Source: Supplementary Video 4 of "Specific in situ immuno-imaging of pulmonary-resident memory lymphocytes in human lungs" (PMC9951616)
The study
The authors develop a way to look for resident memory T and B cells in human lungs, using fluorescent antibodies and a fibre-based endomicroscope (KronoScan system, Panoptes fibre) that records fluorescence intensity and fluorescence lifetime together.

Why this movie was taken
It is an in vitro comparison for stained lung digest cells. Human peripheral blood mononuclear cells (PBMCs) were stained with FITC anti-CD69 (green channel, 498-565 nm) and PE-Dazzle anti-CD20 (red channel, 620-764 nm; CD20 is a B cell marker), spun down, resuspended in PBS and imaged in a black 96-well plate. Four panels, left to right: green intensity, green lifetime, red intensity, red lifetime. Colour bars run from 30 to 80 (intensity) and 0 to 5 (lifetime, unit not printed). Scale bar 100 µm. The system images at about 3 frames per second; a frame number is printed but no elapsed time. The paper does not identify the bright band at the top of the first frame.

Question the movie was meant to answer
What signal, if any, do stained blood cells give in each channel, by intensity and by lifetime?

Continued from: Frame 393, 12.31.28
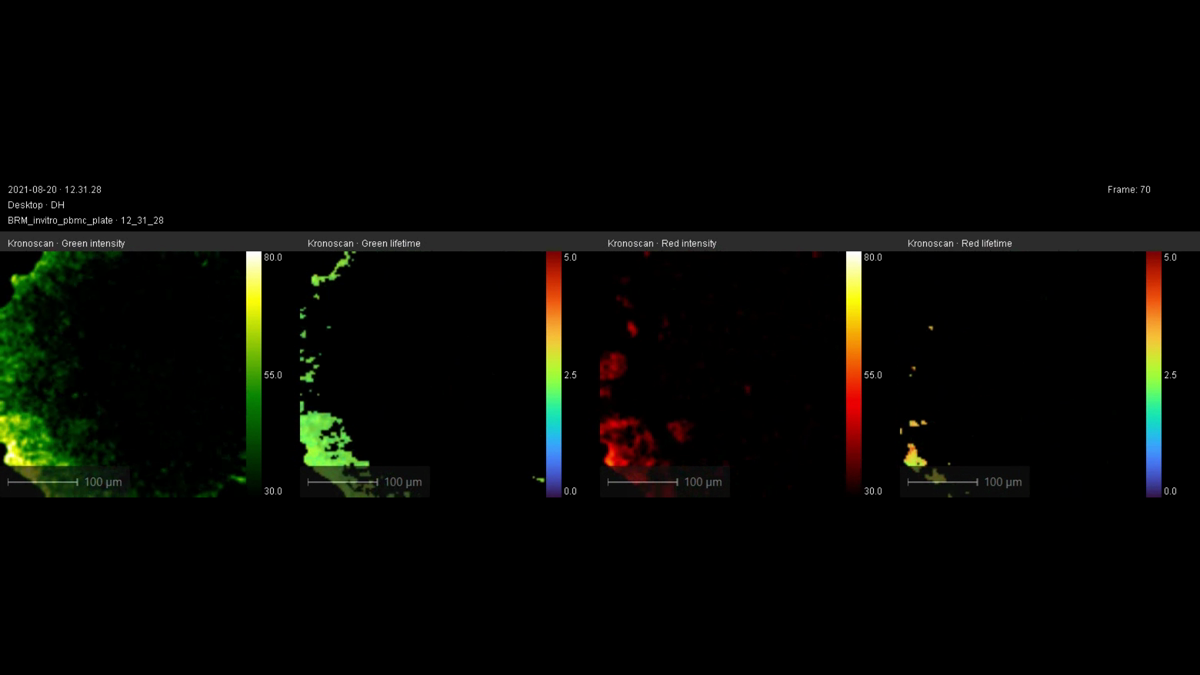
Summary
The suspension contains PBMCs out of the circulation, with anti-CD20 expected to mark the B cell minority and anti-CD69 any cells carrying CD69, which resting blood cells largely lack. The clock stays at 12.31.28, so times come from printed frame numbers at about 3 per second.

The view is nearly empty until a burst of about 0.1 s saturates both channels across frames 36 and 37. Its straight borders fit a line-by-line scan, and similar bursts occur in the companion PBMC and lung digest movies, so it is not a layer of cells. At frame 37 many CD20-labelled bodies, probably B cells or aggregates, are present; by frame 42 (about 1.7 s) most are gone. Dense labelled material then returns, peaking at frames 46-47 (about 3 s), when the CD69 glow fills most of the view. At frame 56 (6 s) a chain of CD20 bodies appears; it is gone in the next new frame, replaced by sparse bodies. By frame 70 (11 s) CD20 bodies are few and the CD69 glow has retreated.

Changes this fast fit fluid or probe movement, not crawling or altered antigen expression. Brightness often changes during a single scan, so some apparent fronts are probably changes in time rather than cells sweeping across. The fixed outline at the corner probably belongs to the fibre.

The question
The movie answers this partly. In the CD20 channel, the stained PBMC sample gives discrete, cell- to clump-sized bodies, clearest at frames 37 and 57, consistent with labelled B cells. The CD69 channel gives mainly a diffuse, speckled glow, more like unbound FITC or out-of-focus label than many CD69-positive cells, plus a few compact bodies: some without CD20 (frames 38-45) and a few matching CD20 (for example frames 51-56 and 59-62). Lung digest stained with the same antibodies looks different: compact CD69-channel bodies of 11-14 µm, few with CD20 (Supplementary Video 2).

CD69-channel lifetime stays near 2.3-2.6 in glow and bodies alike. CD20 bodies mostly read 2.6-2.8, against 2.8-3.3 at the corner, and the ranges overlap, so lifetime offers only slight separation within this movie. Digest cells read shorter in the CD69 channel, mostly about 1.7, but that value rises to about 2.2 within the digest movie, so it is not a safe signature. Without unstained, single-stain or isotype controls, the movie cannot establish specific binding or CD69 negativity.

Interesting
First, many CD20 bodies span 20-40 µm, and frame 56 shows a chain, whereas the sparse bodies at frame 57 are only 13-17 µm. Pelleting may have clumped B cells, or antibody may have aggregated; blur also enlarges single cells. I am moderately sure some are clumps. Confocal imaging with a nuclear dye, before and after filtering, would test this.

Second, bodies with signal in both channels appear at frames 51-56 and again, repeatedly near one side, from 59 to 70, and their two signals move together. They could be CD69-bearing B cells, perhaps recently activated, but dead cells or debris are equally possible. My confidence that each was one object is moderate; that any was such a B cell, low. Flow cytometry with a viability dye, Fc block and single-stain controls would help.

Third, the corner's CD20-channel lifetime stayed long while the CD69 glow fell, and most CD20 bodies lacked the glow's pattern. In PBMCs stained for CD69 and CD103, a comparable CD69 glow gives no signal in this second channel outside the bursts (Supplementary Video 3). FITC spillover and bare fibre background are therefore unlikely sources of the CD20-channel signal, and unbound or trapped PE-Dazzle conjugate at the corner is a reasonable guess. Imaging cell-free supernatant, free PE-Dazzle conjugate, unstained cells and PBS through the same fibre would test this.

